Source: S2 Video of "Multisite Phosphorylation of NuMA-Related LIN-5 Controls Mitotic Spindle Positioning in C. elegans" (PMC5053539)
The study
The authors change single amino acids of LIN-5 that are phosphorylated in C. elegans, using CRISPR/Cas9, and test what this does to chromosome segregation, spindle position and the forces that pull on the spindle from the cell cortex.

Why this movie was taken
It is the control (normal lin-5) for a set of spindle-severing movies of LIN-5 mutants. A one-cell embryo expresses GFP-β-tubulin (shown in grey), which labels microtubules. A pulsed UV laser is used to cut the spindle midzone at anaphase onset, and the anterior and posterior spindle poles are then tracked to measure their peak speeds. Spinning disk confocal, 100x objective, 25°C. Single panel, anterior to the left. Frames are 0.5 s apart; 57 frames, about 28 s. No clock or scale bar is printed, and the frame in which the cut is made is not stated.

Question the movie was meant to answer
After the spindle midzone is cut in a control embryo, how does each of the two spindle poles move, and how fast?

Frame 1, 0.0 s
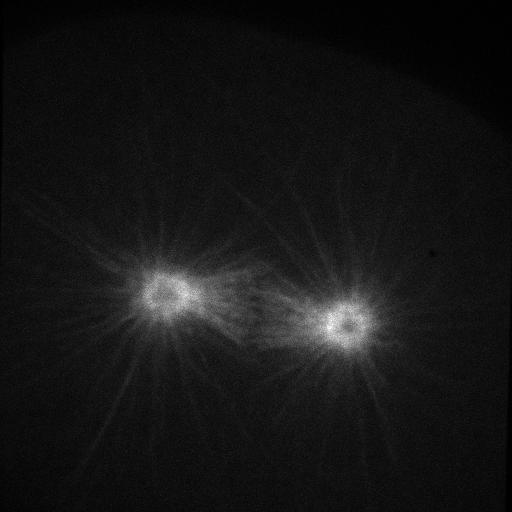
The one-cell embryo has built its first mitotic spindle, and GFP-β-tubulin shows its main parts. Two centrosomes, each a bright ring of tubulin around a dimmer core, send kinetochore and other spindle microtubules toward the chromosomes and long astral microtubules out toward the cortex. The chromosomes are unlabelled, but probably occupy the dim band where the two half-spindles meet.

From other work, LIN-5 acts with Gα and GPR-1/2 to anchor and activate dynein at the cortex (PMC6214656). Dynein holds the ends of astral microtubules as they shorten and so pulls the poles outward. PAR polarity makes this pull stronger at the posterior, which shifts the spindle off centre and makes the first division unequal. In an intact spindle the midzone mechanically couples the poles and masks the pull on each one. Cutting it should free them, so that each pole's speed reports the net force on its own aster, together with cytoplasmic drag.

Here the half-spindles still face each other across a narrow gap and no pole has sprung away, which fits metaphase or anaphase onset, with the cut either still to come or only just made. The spindle lies within about five degrees of the embryo's long axis, as far as the visible part of the outline allows that axis to be judged, so it is already aligned for an anterior–posterior division. Both asters already radiate widely, so the links needed for pulling are probably in place.

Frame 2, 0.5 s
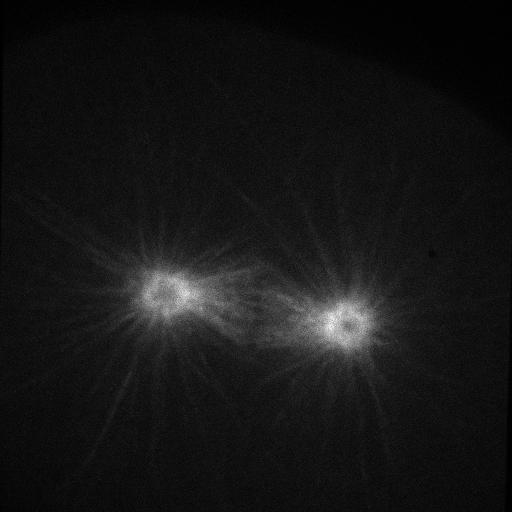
The spindle is still holding together as one mechanical unit: over this half second neither centrosome moves appreciably, and the two half-spindles keep the same narrow gap between them. Any cortical pull on the asters is therefore still balanced, most likely by the connection through chromosomes and midzone, so the cut has probably not yet released the poles. The stillness does not show that pulling forces are absent, because an intact spindle would hide them.

The asters are less static than the poles. Several long astral microtubules around both centrosomes look fainter or slightly displaced, while the main fans keep their layout. This fits the fast growth and shrinkage known for astral microtubules in this embryo, though fibres drifting out of the thin confocal section would look the same. This pair of frames gives a near-zero baseline for the pole speeds that follow.

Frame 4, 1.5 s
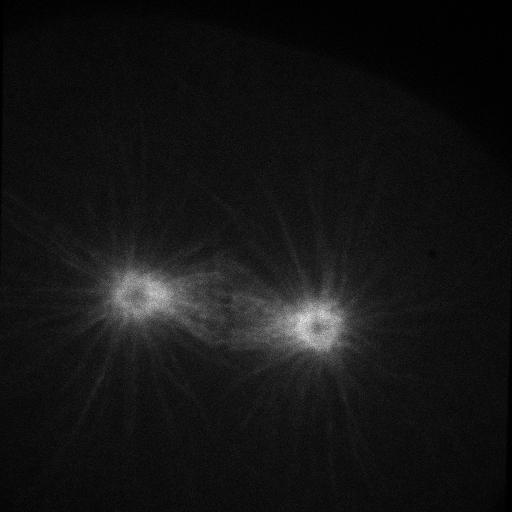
The spindle remains a single coupled unit, with no sign yet that either pole has been released. Both centrosomes change position by nearly the same amount toward the anterior side, but the asters and the embryo's edge move with them, so this is the whole embryo being shifted under the microscope, not cortical pulling. The distance between the poles stays essentially constant. If the midzone had been cut, unequal pulls on the two asters should have driven the poles apart.

The dim band between the half-spindles keeps about the same depth and width, with small dark patches where spindle microtubules meet it. These are probably unlabelled chromosomes excluding tubulin, still close to metaphase or just entering anaphase. Spindle microtubules still reach both sides of the band, so the bridge looks intact, and the cut most likely lies ahead. Long astral microtubules still radiate from both poles toward the cortex, ready to transmit force.

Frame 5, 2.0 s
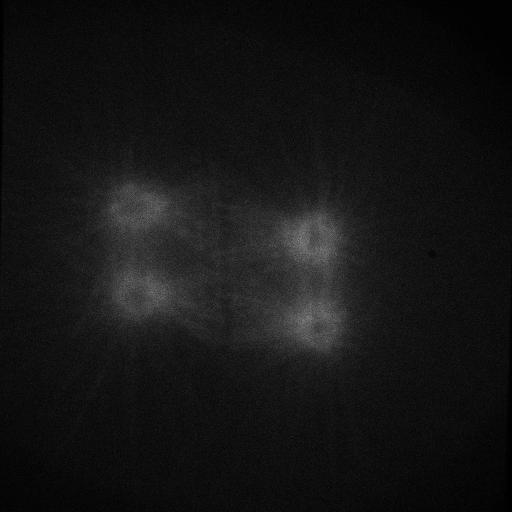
The embryo still has a single spindle with two coupled poles; the four rings of tubulin are not newly split centrosomes. Each pole appears twice at reduced brightness, with both copies offset by the same distance and in the same direction, roughly across the spindle axis. The embryo was most likely moved abruptly during this exposure, perhaps to line up the midzone for the laser, so the frame blends its positions before and after.

Biology could hardly produce this pattern. The offset is about half a spindle length within half a second, probably several micrometres, much faster than cortical dynein is known to move these poles. Centrosome splitting would also not copy both half-spindles.

The distance between poles is nearly the same in both copies, so neither pole shows release. The faded asters and blurred midzone reflect the split exposure, not microtubule loss, and this frame cannot show whether the midzone has been cut or be used for pole speeds.

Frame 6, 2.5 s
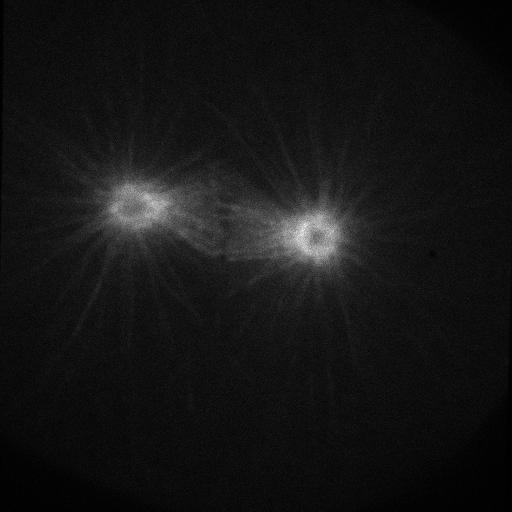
The spindle is again one intact, coupled structure, which confirms that the four rings at 2.0 s were two poles caught in two positions. Both centrosomes now sit where one of the two faint pairs was, at nearly the same separation, so the embryo was moved and neither pole has been released.

The asters are back at full brightness, with long microtubules radiating toward the cortex. This cannot be regrowth: microtubules in this embryo are known to grow at only around a micrometre per second, too slowly to rebuild such asters in half a second. The pulling links therefore probably survived the move.

Spindle microtubules from each pole still converge on a thin, dim, uneven band, probably unlabelled chromosomes not yet clearly separated. No wide gap has opened there, so the midzone has probably not been cut, though a cut made within this last exposure might not yet show. This position gives a new baseline for measuring pole movement.

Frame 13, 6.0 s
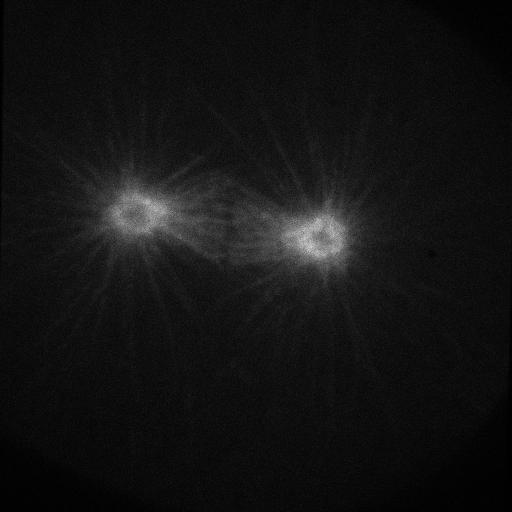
The spindle remains one coupled unit, but it has begun to tilt and lengthen very slightly. Around 4 to 5 s the anterior pole moves sideways, turning the spindle by about two degrees, slightly away from the embryo's long axis as judged from its outline, while the posterior pole edges toward the posterior. The poles separate by only about 2%, and the embryo's edge stays put, so this is probably real spindle movement, unlike the earlier stage shift. Slightly unbalanced cortical pulling on the two asters would explain it, perhaps as early rocking or posterior displacement, but steps this small cannot separate those possibilities.

Spindle microtubules from both sides still run up to the same thin, dim band, probably unlabelled chromosomes. No wide gap opens and neither pole springs away, so the midzone bridge still appears to carry the load and a successful cut has probably not happened. Astral microtubules still radiate widely from both poles, leaving force transmission to the cortex possible.

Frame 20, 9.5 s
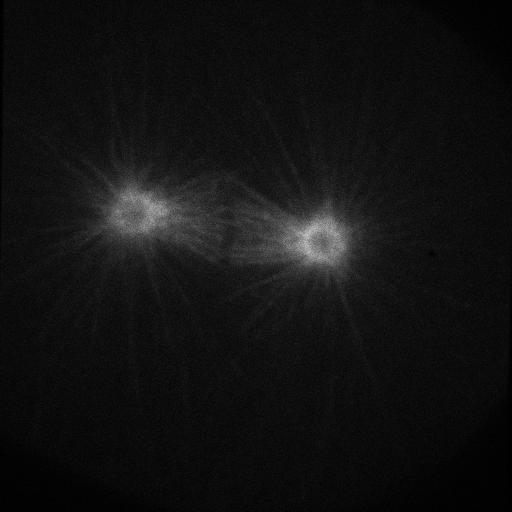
The spindle is still one coupled structure, and the posterior pole is now moving sideways rather than outward. Between 6.0 and about 8.5 s it drifts across the spindle axis by roughly 2% of the spindle's length, while the anterior pole hardly moves and the distance between them stays almost constant. The spindle therefore tilts back by about one degree, reversing roughly half of the earlier turn. Sideways motion without lengthening fits a small imbalance of cortical pulls on opposite sides of the posterior aster, perhaps the start of rocking, with the midzone still resisting separation.

The dim band, probably aligned chromosomes, stays narrow, with spindle microtubules reaching both its faces, so separation is not yet visible. The brief bright streak beside the posterior centrosome at 6.5 s is probably a detector hit: it lies away from the midzone, and neither a gap nor recoil follows. The effective cut still appears to lie ahead.

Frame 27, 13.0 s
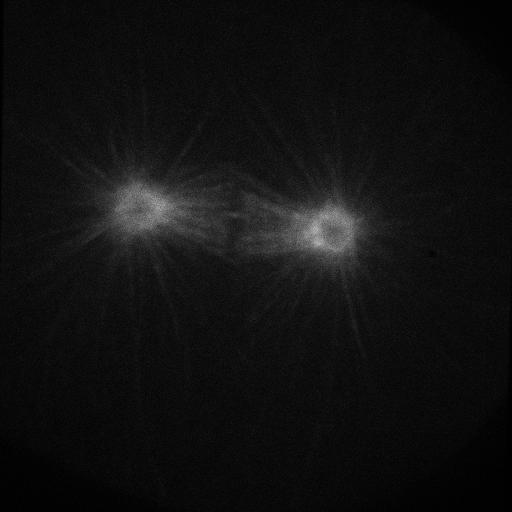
The spindle is now being pulled toward the posterior and is starting to lengthen, while its two halves remain coupled. From about 10.5 s the posterior centrosome moves steadily outward and sideways, covering about 7% of the spindle's length. The anterior one shifts less than half as far, following slightly toward the posterior, so the poles separate by about 2.5%. Unequal movement rules out a simple embryo shift and fits a stronger net pull on the posterior aster.

The posterior pole's sideways motion reverses its 6.0–8.5 s drift and turns the spindle back by about two and a half degrees. This reversal strengthens the case for rocking, in which cortical pulls on opposite sides of the aster take turns to dominate.

The dim band becomes slightly wider, though no darker, and a short streak of tubulin bridging it grows more distinct, possibly a bundle of microtubules passing between chromosomes. Together with the elongation, this may mark anaphase onset, although separate chromosome sets cannot be seen. Gradual separation without recoil or a severed gap suggests that the midzone is still uncut.

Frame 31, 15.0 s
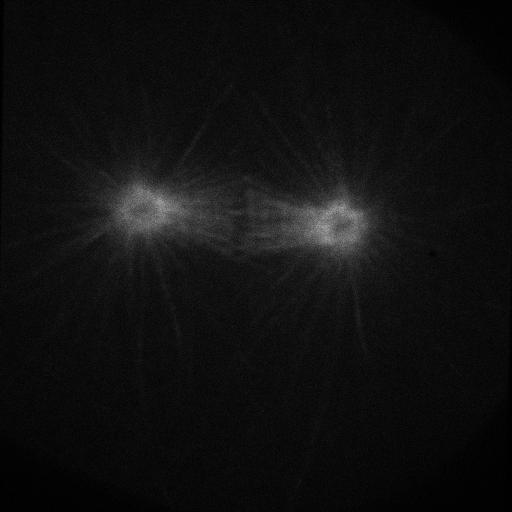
The spindle is still being pulled toward the posterior as a coupled unit. The posterior centrosome travels another 5% or so of the spindle's length, mostly outward and partly sideways, in small steps without a sudden jump. The dim band moves posteriorly with it, and the anterior centrosome follows by about 40% as much, so the poles separate by nearly 2% more. A released anterior pole should be pulled anteriorly, so its trailing motion argues that the midzone still transmits the stronger posterior pull across the spindle.

The posterior pole's sideways drift continues in the same direction, turning the spindle another two degrees, further from the embryo's long axis as judged from its outline. This may be the same rocking swing.

Spindle microtubules still flank the dim band closely. The tubulin streak across it dims by 15.0 s but is still visible; the dimming could be microtubule turnover or focus. Elongation supports approaching or early anaphase, yet chromosome separation is not resolved and there is no sign of a successful cut.

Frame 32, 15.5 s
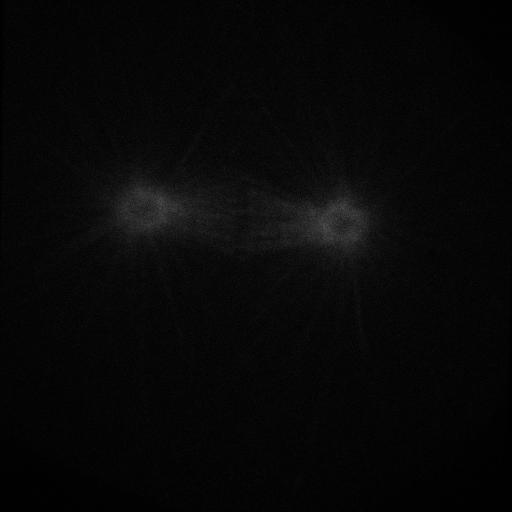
The spindle is still coupled and its poles have barely moved. Both centrosomes stay within about 1% of the spindle's length of their 15.0 s positions, and the distance between them does not grow, so the cortical pull has not yet visibly separated them.

GFP-β-tubulin drops to a fraction of its former signal in the centrosomes, spindle and asters alike, and the background darkens too. Microtubule loss would not dim everything together while the same rings, spindle fibres and several of the same long astral microtubules stay in place. Local laser damage should be confined to the midzone. The likeliest cause is less imaging light in this exposure, possibly because acquisition was interrupted to fire the UV laser.

If so, the cut may be starting now, but this is a guess. Faint tubulin still flanks the dim band, no cleared gap is resolved, and neither pole recoils. The dimness would hide a small lesion, so the frame gives pole positions just before any release rather than evidence that the midzone is whole.

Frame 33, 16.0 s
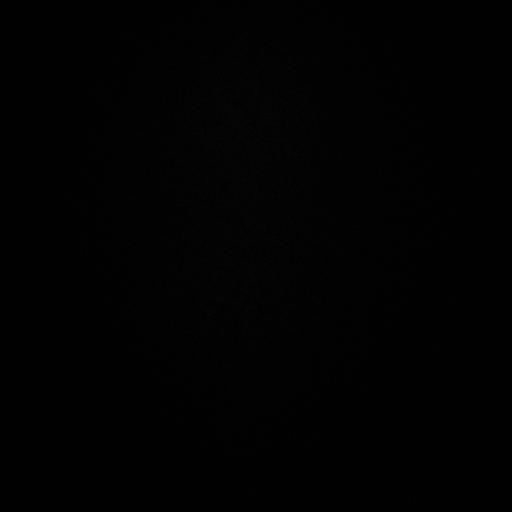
The spindle cannot be followed in this interval: GFP-β-tubulin signal is essentially gone from centrosomes, half-spindles and asters together. The embryo has not lost its microtubules, since even complete depolymerisation would leave fluorescent tubulin dispersed in the cytoplasm. More probably the excitation light is now off, which supports reading the 15.5 s dimming as a partly lit exposure at the start of an interruption.

What remains is a very faint, diffuse glow without rings or fibres, stretched across the spindle axis and roughly over the midzone. It could be scattered light or weak fluorescence from a UV cut made across the spindle, but it is too close to background to establish this.

The midzone is probably being cut about now, though neither a lesion nor pole release is visible. The 15.5 s positions therefore remain the last usable starting points, and any jump when signal returns would give only an average speed across this blind gap.

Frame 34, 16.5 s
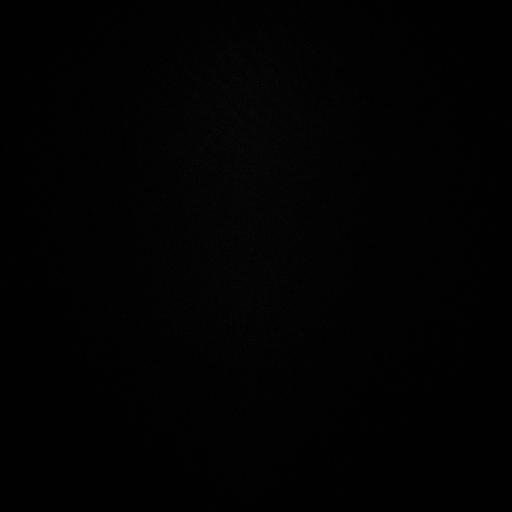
The spindle is probably still being cut, but neither pole can be followed because GFP-β-tubulin shows no rings, fibres or asters for a second frame. The faint glow stretched across the spindle axis persists in about the same place and becomes slightly stronger and broader. That makes random background less likely and modestly supports light from UV pulses swept across the midzone. It does not look like returning tubulin signal, which should reappear as two centrosomes with their half-spindles, and it does not itself show that microtubules have been severed.

If some midzone microtubules have already been cut, dynein at the cortex may be starting to pull the asters apart unseen. In other work, poles of control embryos freed by a laser cut at anaphase onset moved at about 0.5 µm/s (anterior) and 1.0 µm/s (posterior) (PMC2924899), so even this short blind gap could hide part of the recoil. The pole positions at 15.5 s remain the last usable reference.

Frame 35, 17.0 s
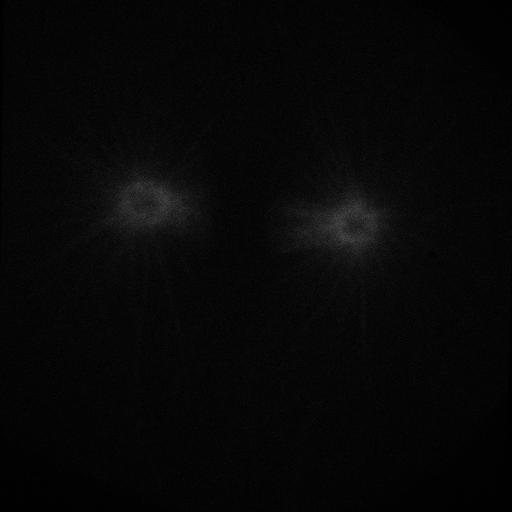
The midzone has now very probably been cut. GFP-β-tubulin returns as two separate half-spindles, with an empty gap where the thin dim band had been. The gap spans more than a third of the distance between the centrosomes and lies where the faint glow was centred along the spindle, which strengthens the reading of that glow as light from the UV cut. Bleaching could also darken the midzone, and signal is still low everywhere, probably because imaging light was only partly restored, so a few surviving microtubules could go unseen.

Damage seems confined to the middle: both centrosomes keep their tubulin rings, stubs of spindle microtubules still point inward, the posterior one longer, and faint astral microtubules still radiate outward. Dynein at the cortex could therefore keep pulling on both asters, now with little or no bridge to resist it. The poles are already about 6% farther apart than at 15.5 s. Almost all of this comes from the posterior pole moving outward; the anterior pole has shifted only sideways. The gap thus combines destroyed microtubules with some unseen separation, so its width is not a measure of recoil. Brighter frames should show each pole's speed.

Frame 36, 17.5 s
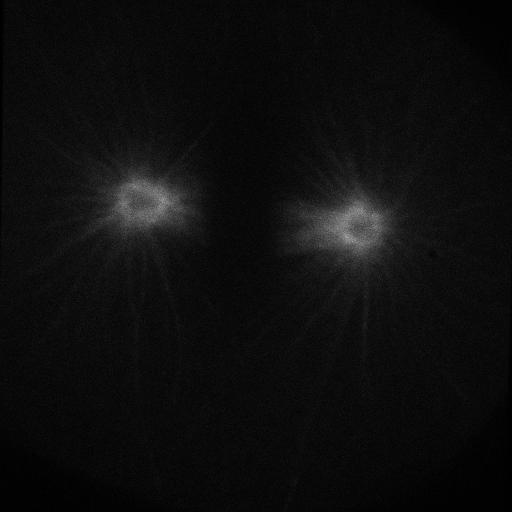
The two asters are now being pulled apart in opposite directions, the first sign that the cut released both poles. The posterior centrosome moves outward by just over 2% of the spindle's length and the anterior one by about 2% in the opposite direction. Opposed motion rules out an embryo shift. It also reverses the anterior pole's earlier trailing toward the posterior, as expected once the bridge no longer drags it along. The poles separate by about 4% in half a second, more than twice what they managed in the two seconds before 15.0 s. The difference between the poles is still too small to say which is pulled harder.

The gap stays empty as GFP-β-tubulin brightens elsewhere, so dim imaging did not create it. The cytoplasm in line with it is dark too, so bleaching probably contributes, and recoil is the better evidence of severing. Long astral microtubules still radiate from both centrosomes, leaving cortical dynein, probably the source of this pull, something to grip.

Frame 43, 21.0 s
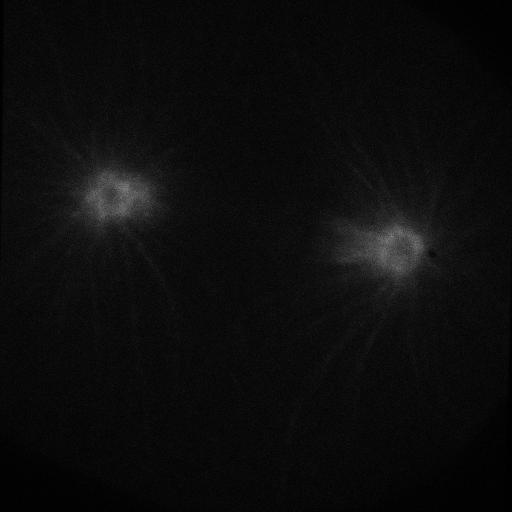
Cortical pulling now drives the freed asters apart at clearly different speeds. From 17.5 to 21.0 s the posterior centrosome travels about 21% of the 17.5 s pole-to-pole distance and the anterior about 13% in the opposite direction, widening that distance by a third. The embryo's edge stays nearly in place, so the embryo is not shifting. If the poles began about 13 µm apart, mean speeds are near 0.8 and 0.5 µm/s. Both poles keep a fairly steady pace until about 20 s and then slow a little. The asymmetry fits stronger LIN-5–dynein pulling at the posterior, unless drag differs; in other work, control embryos cut at anaphase onset gave about 1.0 and 0.5 µm/s (PMC2924899).

The posterior pole also drifts sideways, probably from unequal lateral pulls, and some long astral microtubules trail behind it in curves.

The gap widens slightly more than the poles separate because the anterior spindle stub shortens and dims, probably by losing tubulin from cut ends; the posterior stub keeps its length. The dark cytoplasmic band lightens, probably as unbleached tubulin diffuses in, yet no bridge reappears, which strengthens the case for severing.

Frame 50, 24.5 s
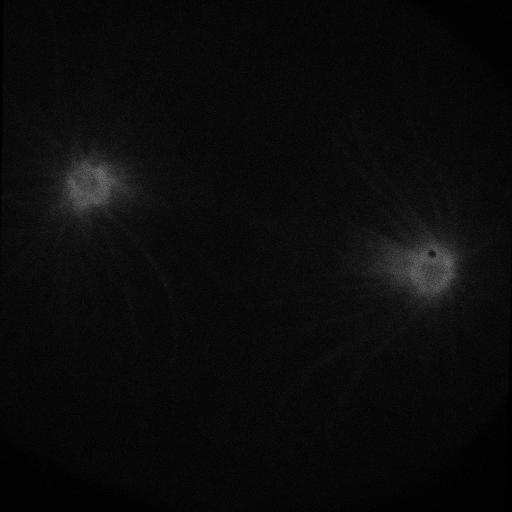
The freed asters are still being pulled apart, but both are now slowing, by similar proportions. The posterior centrosome averages roughly 0.65 µm/s and the anterior 0.4 µm/s (same assumed scale), each about 15% slower than before, so the posterior keeps its lead of about one and a half times. Both peaks have probably passed. Pole separation grows by another 20% or so. As an aster nears the cortex, the outward pull may weaken or microtubules may push back; these frames cannot distinguish these.

Both poles also drift sideways in opposite directions, the posterior about twice as far, probably from unequal lateral pulls. Behind the anterior pole, a long astral microtubule bows more strongly while its outer part barely moves, as if held back by cytoplasmic drag or contact.

The anterior spindle stub shrinks almost to the brightness of the surrounding aster, fitting continued depolymerisation. The posterior stub instead keeps its length and its brightness relative to its own centrosome for most of this interval, so it is more stable or better kept in focus. No bridge reforms.

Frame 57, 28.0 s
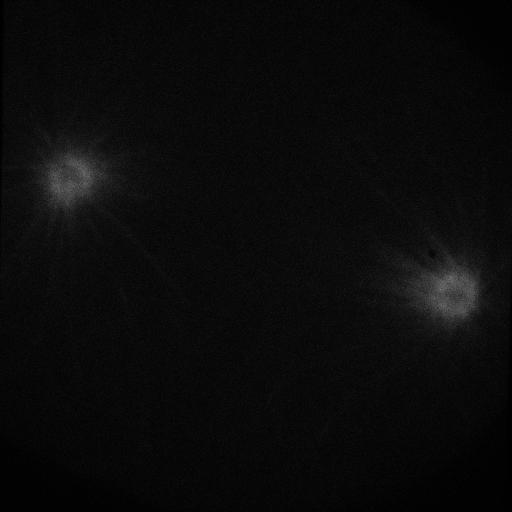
The cortical pull on both freed asters is weakening, but neither pole has stopped. Using the same assumed scale, the posterior centrosome averages roughly 0.55 µm/s and the anterior 0.35 µm/s, so both slow again, the anterior slightly more in proportion. The posterior speed includes a strong sideways component, while the anterior pole moves almost straight outward. Unequal lateral pulls on the posterior aster, as in the earlier rocking, would explain this.

The bowed microtubule behind the anterior pole straightens, as expected if a retreating aster draws out a fibre held back farther along, although another fibre could have entered focus. The posterior stub persists as a fan that now fades relative to its centrosome, while the anterior stub no longer stands out from its aster, and no midzone bridge re-forms.

Since 17.5 s the poles have separated by about four fifths of their starting distance. In this control, both poles therefore move outward after the cut, and the posterior is faster throughout the measurable recoil, consistent with stronger posterior LIN-5–dynein pulling.

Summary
The first mitotic spindle of the embryo is pulled from outside through its astral microtubules; in other work, cortical LIN-5–dynein does the pulling. Up to about 10 s the half-spindles face a narrow dim band, probably unlabelled chromosomes, and the poles stay coupled, apart from tilts of one or two degrees (the large shift at 2.0 s was the embryo being moved). From about 10.5 to 15.0 s the posterior pole moves posteriorly, the anterior pole trails it and the spindle lengthens by about 4%, suggesting anaphase onset. Tubulin signal is lost at 16.0–16.5 s, probably during the UV cut. At 17.0 s an empty gap separates the half-spindles, and by 17.5 s both poles move apart. By 28.0 s their separation has grown by roughly 90% from 17.0 s. The anterior spindle stub shrinks away while the posterior one persists and fades late, no bridge re-forms, and both poles slow without stopping.

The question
After the cut both poles move outward in opposite directions, the posterior faster. Between 17.0 and 28.0 s the posterior pole travels about 1.5 times as far as the anterior, or about 1.4 times along the embryo's long axis, because much of its path is sideways. Assuming poles 13 µm apart at 17.5 s, mean speeds are about 0.8 and 0.5 µm/s at 17.5–21.0 s, then fall to 0.55 and 0.35 µm/s by 24.5–28.0 s. Averaged over one second, the fastest visible movement is about 0.85 µm/s for the posterior pole (17.5–18.5 s) and 0.55 µm/s for the anterior (17.5–20.5 s). Published control embryos cut at anaphase onset gave 1.0 and 0.53 µm/s (PMC2924899), so the ranking and rough size agree. The movie answers direction and ranking clearly (15.0, 17.0, 17.5–28.0 s), but absolute speed only partly: it has no scale bar, and the signal is lost at the cut, so a faster peak could be hidden. One embryo gives no measure of variation.

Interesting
1. The anterior pole may be released late. Between 15.5 and 17.0 s it shows no net outward movement, only a sideways shift, while the posterior pole moves outward by about 6% of the spindle's length; anterior recoil shows only by 17.5 s. The cut may have come late in the blind gap, or residual links held the anterior pole. Low confidence; faster imaging during cutting and repeats would test it.

2. The posterior stub outlasts the anterior one. Relative to its own centrosome it stays equally bright until about 24 s, while the anterior stub fades to the level of its aster by about 26 s. Microtubule stability could differ between half-spindles, but the posterior stub is already longer at 17.0 s, so the cut may have fallen nearer the anterior side, and focus could contribute. The difference is clear, the cause uncertain; cuts at varied positions, with z-stacks and a chromosome marker, would help.

3. The posterior aster swings sideways during recoil, turning the line between the poles by about 11 degrees. Unequal lateral pulls, as in the suspected rocking before the cut, could explain it. The swing is clear, the cause moderately likely. Tracking many embryos, with partial GPR-1/2 depletion or cuts beside one aster, would test it.

